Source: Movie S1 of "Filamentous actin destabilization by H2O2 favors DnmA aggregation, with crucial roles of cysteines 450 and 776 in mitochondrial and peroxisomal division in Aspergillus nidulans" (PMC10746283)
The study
The authors use genetics and live confocal microscopy to ask how hydrogen peroxide affects where DnmA is found in the cell, and what conserved cysteines of DnmA do in the division of mitochondria and peroxisomes.

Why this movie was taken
It is part of the basic description of DnmA in growing hyphae with its receptor FisA present. The strain appears to be CVG14: DnmA tagged with GFP (green), expressed from its own promoter, and the mitochondrial matrix labelled with mCherry (red). The text cites the movie before describing peroxide treatment, so the hypha is probably untreated, but this is not stated outright. Single merged panel. Observations were made at 34 °C, probably by Airyscan confocal. The printed clock runs from 00:00 to 09:20, probably min:s, which would be about 35 s per frame over 17 frames. Scale bar 5 µm. The text available does not explain the white arrowhead.

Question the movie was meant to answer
Where is DnmA in the hypha relative to the mitochondria, and does its distribution change over time?

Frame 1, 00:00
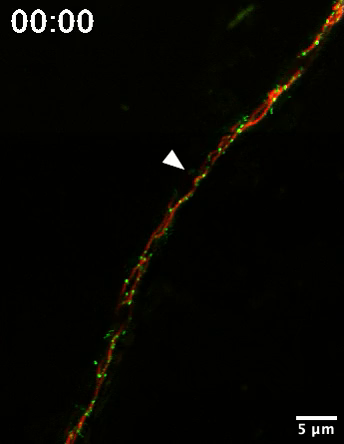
This hypha of *Aspergillus nidulans* is a tubular cell whose mitochondria run lengthwise, and whose shape depends on fusion balanced against division. DnmA is the fungal relative of Drp1/Dnm1, a cytosolic GTPase. In yeast and animals such proteins are recruited by receptors, assemble into rings or spirals around the organelle and, by hydrolysing GTP, constrict it; the tail-anchored protein FisA, present here, is the likely docking partner on mitochondria and peroxisomes. The movie asks where DnmA-GFP sits along the matrix-labelled mitochondria and whether those sites persist or turn over.

At the start the mitochondria form long, thin tubules, often two or more side by side and seemingly crossing or joining, so the network is elongated rather than fragmented. The dim interruptions could be real breaks or tubules leaving the focal plane. DnmA is concentrated in many discrete puncta, most on or against the tubules, with little diffuse signal, so much of the detectable protein appears to be assembled. Many puncta sit on unbroken tubules, so a punctum alone does not mean imminent division. Other puncta and short streaks lie beside the mitochondria, possibly on peroxisomes, at the cortex or in motion. Beside the arrowhead, off the main tubule, there is only faint DnmA signal.

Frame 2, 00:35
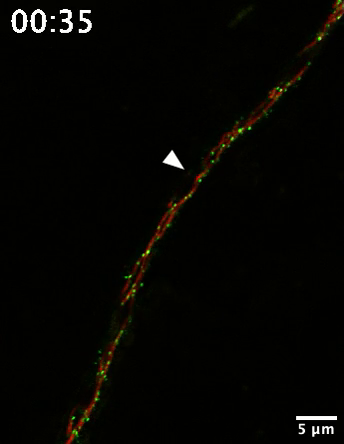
DnmA redistributes within half a minute while the mitochondrial network keeps its overall layout, so the DnmA pattern changes faster than the organelle it decorates. The long tubules remain largely continuous, and the gap near the upper end of the hypha was already there. Many DnmA puncta still lie on or against the tubules but in a different arrangement. A bright one where tubules converge above the arrowhead seems to stay in place, and several fuzzy streaks beside the mitochondria have given way to separate dots or vanished.

Assembly and disassembly, sliding along the tubule, movement with another organelle or drift out of focus could each explain this, and 35 s sampling cannot link individual puncta securely. Near the lower end a side strand becomes clearer, carrying a DnmA punctum and arching back toward the main tubule through a much dimmer stretch, but no division is evident despite the many puncta. Matrix and DnmA signals both fall by about half in the upper part of the hypha only, together with the empty background there, because the upper part of the first image was recorded brighter; neither mitochondria nor DnmA were lost. The faint DnmA beside the arrowhead has nearly disappeared.

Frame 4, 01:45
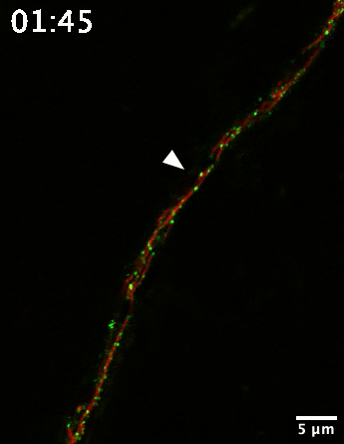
The mitochondrial network is now remodelling as well as its DnmA coat, and two places could have divided. Near the lower end, the side strand that arched from the main tubule at 00:35 has changed by 01:10 into a small, bright mitochondrial piece encircled by DnmA puncta, with the rest of the strand below. At 01:45 the piece sits about 3 µm from a blunt stub whose tip also carries DnmA, with only a trace of matrix signal between them. DnmA-driven scission would leave this arrangement, but no constriction was caught, and the piece could be the crest of an arch whose sides have left focus.

Beside the arrowhead, the thin, dim stretch present at 00:35 falls to little more than background at 01:10, leaving two apparent ends with DnmA puncta close by. By 01:45 a faint thread between them is almost as strong as before, so the break lasted for a single time point at most and probably reflects stretching or focus; rapid scission and refusion cannot be excluded, and a matrix marker cannot show whether the outer membrane was cut.

Just below, a side strand bows out into a small loop by 01:10 and lies closer to its neighbour again by 01:45. Toward the upper end, tubules now overlap across the earlier gap, through sliding, extension or refocusing. Most puncta still sit on intact tubules. A bright DnmA cluster has appeared off the lower mitochondrion, perhaps on a peroxisome, which is unlabelled here.

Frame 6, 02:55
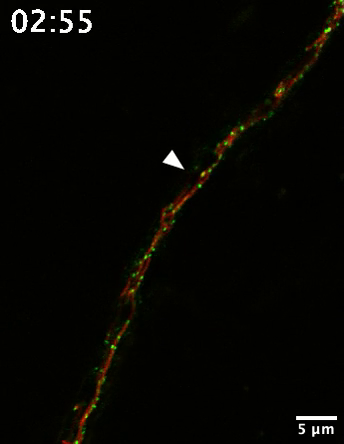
The mitochondria are changing their contacts within tens of seconds without fragmenting. Beside the arrowhead, a thin matrix thread flanked by DnmA puncta already spans the former gap at 02:20 and is stronger at 02:55, which argues against a lasting division there: the ends may have re-fused, but stretching or a return to focus is simpler. Farther up, another gap opens by 02:20 and is spanned again, dimly, at 02:55, so brief matrix gaps here are poor evidence of scission.

Below the arrowhead, side strands spread into a small ring with DnmA around its edge, probably through bending or sliding of neighbouring tubules. Farther down, the thin thread joining the branched region to the lower tubule is at its clearest by 02:55, although a bright punctum marked its lower end at 02:20, so DnmA sat there without cutting it.

The small piece near the lower end stays apart from the main tubule with a DnmA punctum on it, yet dim matrix now runs down from it toward the lower mitochondria. It may therefore be the in-focus crest of a strand that was never cut.

DnmA sites appear to differ in lifetime. A bright punctum near the arrowhead seems to stay for 70 s, perhaps a stable assembly, whereas the compact cluster off the lower mitochondrion is gone by 02:20, having dispersed, moved or left focus.

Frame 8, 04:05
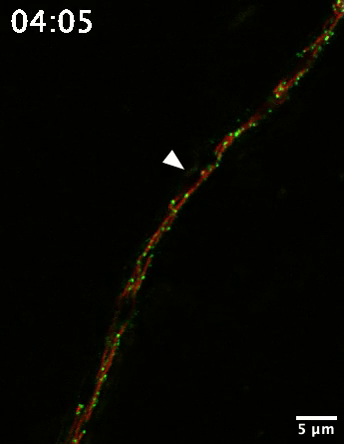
The mitochondria keep rearranging side strands and contacts while DnmA stays on them as puncta. Below the arrowhead, the ring is still open at 03:30, divided into two small loops with DnmA at the edges, but by 04:05 it has closed up. Only a short side branch remains, with a bright DnmA punctum at its free end. The strand may have been cut there, but retraction, folding against its neighbour or a focus change would look the same. The tubule beside the arrowhead stays continuous. Its bright punctum persists through 03:30 and then dims, so even a long-lived DnmA site probably loses protein or leaves focus without visible scission there.

Farther down, the thread that joined the branched region to the lower tubule fades, losing more than half its matrix signal by 03:30 and most of it by 04:05. A second thread, less than 2 µm to its side, becomes clearer at the same time. A fade spread over two time points, with a partner brightening, suggests the pair shifting through the focal plane more than a single cut, although division of the first thread is possible.

Near the lower end the small mitochondrial piece still stands apart from the main tubule, nearly 3 minutes after it first appeared, and DnmA brightens at both its ends by 04:05. It is the most lasting candidate fragment so far, though a strand out of focus could still connect it.

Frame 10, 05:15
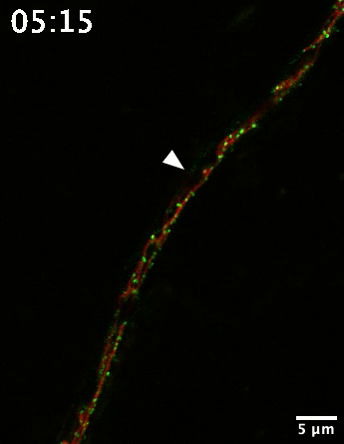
The mitochondria continue to exchange contacts along the hypha, with DnmA redistributing over them and no net fragmentation. Below the arrowhead, the short side branch becomes a longer, dim strand running beside the main tubule, with DnmA clustered near their contact at 04:40 and only a bright punctum there by 05:15. This weakens the idea that the branch had been cut at 04:05: the strand was probably partly out of focus, or has since extended.

Farther down, neighbouring strands separate by 05:15, and a bright DnmA punctum marks the sharp bend or end of one. That could be a division site, but bending or sliding of a strand explains it equally well. Below this, the second thread is now the clearer connection between the branched region and the lower strands, while the first has faded to a trace above a lower strand that seems to end at a DnmA punctum at 05:15. That apparent end may be a cut, or the point where the strand leaves focus.

Near the lower end, the small piece that stood apart comes to lie against the main tubule as its DnmA signal weakens. Contact is clear; fusion is not, and a strand swinging back into focus would look the same. Above the arrowhead, DnmA again forms a row of puncta on persistent mitochondria, consistent with repeated assembly or movement rather than scission at each site.

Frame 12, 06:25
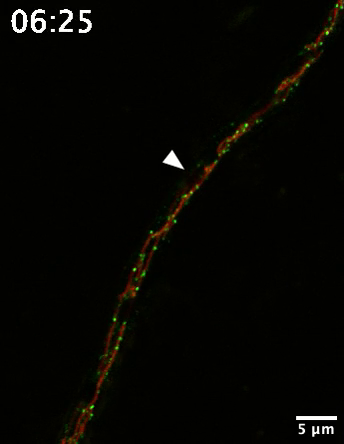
The mitochondria keep changing their contacts, and a site that might have been dividing now looks intact. Below the arrowhead, the strand that ended or bent sharply at a bright DnmA punctum at 05:15 swings back toward its neighbour by 05:50. By 06:25 it runs smoothly into the main tubule with DnmA still on the outside of the bend, which weakens the division reading. Fusion could have joined them, but bending of an already continuous tubule is simpler. The second strand stays parallel, its own link to the junction faint.

Just above the arrowhead, DnmA lies along a thin, dim neck between thicker mitochondrial segments; its matrix signal is weakest at 05:50 and recovers by 06:25, so no lasting break follows. Farther down, an apparent strand tip keeps a DnmA punctum near it in all three time points. A faint trace of the earlier thread still leads on from it, so this may be a site where the strand thins or leaves focus rather than a true end. A loose group of puncta appears beside the upper mitochondria at 05:50 and is mostly gone by 06:25, consistent with mobile DnmA, perhaps on peroxisomes.

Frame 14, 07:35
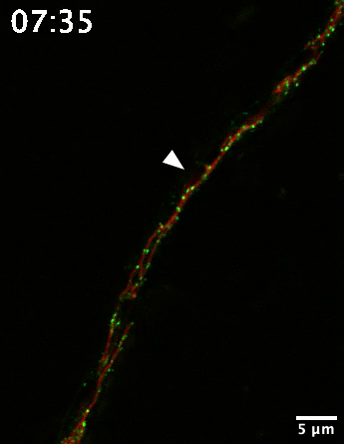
The mitochondria straighten and stay connected near the arrowhead, while a new candidate division site appears farther down. The thin neck just above the arrowhead is an even, continuous tubule by 07:35, as the folded end beside it flattens, and most DnmA now sits to either side of it. The neck was therefore probably a stretched or partly out-of-focus stretch rather than a constriction heading for scission. Below the arrowhead, the two parallel strands both still run up to the junction and DnmA puncta shift along them, so several minutes of decoration have produced no clear cut there.

Farther down, a thin matrix link on one strand weakens from 07:00 to 07:35 as DnmA gathers into a cluster at the end below it. This fits DnmA-driven division, but earlier gaps closed again, so it needs to persist. The neighbouring strand's free tip swings outward, still carrying DnmA, so movement or defocus could also thin the link.

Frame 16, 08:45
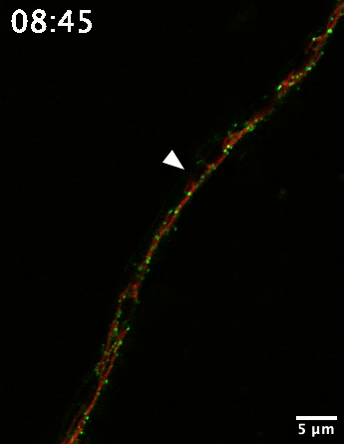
The mitochondria draw together into a tighter bundle, and the candidate division site again fails to hold as a clean break. Along the link that had thinned farther down, dim matrix signal can be followed at 08:10 and more clearly by 08:45, with a row of DnmA puncta on it, while the cluster at the end below has spread into smaller dots along the strands. The 07:35 thinning was therefore more likely stretching or defocus than scission, although rapid refusion cannot be excluded.

The neighbouring free tip swings back inward with a DnmA punctum at its end at all three times, strengthening the case that DnmA can stay at, or keep returning to, a tip. An additional strand becomes visible between these two at 08:10, probably by sliding or coming into focus.

Below the arrowhead, the two parallel strands close up by 08:45 into what looks like one tubule. They may simply lie side by side, since matrix signal alone cannot show fusion.

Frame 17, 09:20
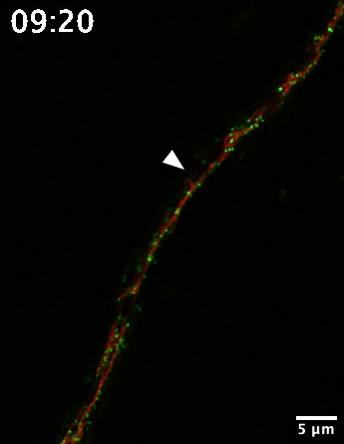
The mitochondria end the movie with a possible division, but an incomplete one. The link that at 08:45 ran from the branch below the arrowhead to the lower strands, under a row of DnmA puncta, has lost about half its matrix signal by 09:20, and just below the branch it drops close to background. The branch now stops at an apparent tip carrying a DnmA punctum, with another near the start of the brighter strand below. DnmA-driven scission could leave DnmA on both new ends, but no constriction was caught. The rest of the link remains as a dim strand, shifted slightly to the side, and the same short stretch had also been the weakest at 07:35 before recovering. With no later frame, scission cannot be told from stretching or a strand tilting out of focus.

The neighbouring strand's apparent tip keeps its punctum, and above the arrowhead DnmA rings a folded mitochondrial segment that stays whole. Over nine minutes, then, DnmA stays mainly in puncta on or beside mitochondria and keeps redistributing without net fragmentation. Most of these assemblies probably do not lead promptly to division, as in human cells, where only 2.5% of Drp1 puncta took part in an observed fission over 10 minutes (PMC4755738).

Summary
The mitochondria of this hypha form long tubules, often two or more side by side, and DnmA assembles on or against them as discrete puncta with little diffuse signal. Related dynamins constrict and cut membranes using GTP after receptor recruitment; FisA probably serves as receptor here, though this movie does not test that. The DnmA pattern changes within 35 s (00:00 to 00:35), faster than the overall network layout.

The tubules then slide, bend, loop and change contacts. A gap beside the arrowhead appears only at 01:10, is almost bridged by 01:45 and continuous by 02:20. Near the lower end, a small piece encircled by DnmA stands apart from 01:10 to 04:05 and lies against the bundle again by 05:15; it is the most lasting candidate fragment, but dim matrix near it at 02:20 and 02:55 suggests it may be the crest of an uncut arch. Farther down the hypha from the arrowhead, one thread joining the branched region to the lower strands fades from 02:55 to 04:05, while a second beside it becomes the main connection. That second thread thins at 07:35, recovers by 08:45 and dims again at 09:20, with a short near-break under the branch that no later frame tests. Neither division nor fusion was demonstrated, and the network did not fragment overall.

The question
The movie answers this partly. DnmA lies mainly in puncta on or touching mitochondria, along their sides, near contacts and at tips: of roughly 60 to 85 puncta detected per frame, 82 to 97% touch the matrix signal, against about a third when the same puncta are displaced sideways. A minority lies off it, as in the cluster at 01:45. Its distribution does change: puncta rearrange between successive frames, while their number and their association with mitochondria hold steady. Matrix and DnmA signals show no progressive loss; the drop after 00:00 is confined to the upper part of the hypha and comes from how the first frame was recorded.

The movie does not settle whether individual puncta assemble, slide or leave focus, nor what the off-mitochondrial puncta mark, because peroxisomes are unlabelled. It also shows no unambiguous DnmA-driven division; the piece at 01:10 and the near-break at 09:20 are only suggestive.

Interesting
1. DnmA repeatedly marks apparent mitochondrial tips, including one lower strand end from about 05:15 to 09:20. In human cells Drp1 can remain on new ends after fission (PMC4755738), but here a faint thread often leads on from the tip, so it may not be a true end; preference for curvature or thin stretches is another possibility. Moderately sure of the association, unsure of its cause. Faster volumetric imaging with an outer-membrane marker, plus a GTPase-deficient DnmA, would test this.

2. Between the branched region and the lower strands the mitochondria are thin in every part of the movie, and there they take one or both of two paths less than 2 µm apart, the clearer path changing between 02:55 and 05:15. A nucleus or vacuole might lie between them, or the strands may tilt out of focus. Fairly sure of the recurrence, unsure of the cause; label nuclei and collect z-stacks.

3. DnmA clusters appear transiently beside mitochondria (01:45, gone by 02:20; another at 05:50). They could be mobile assemblies or peroxisomes, which travel on early endosomes in this fungus (PMC12991151). Low confidence in identity; add a peroxisomal marker. In the companion movie without FisA, under peroxide, the many puncta are replaced by a few large assemblies. That fits FisA placing DnmA on mitochondria, but peroxide differs too, so an untreated *fisA* deletion is the needed control.

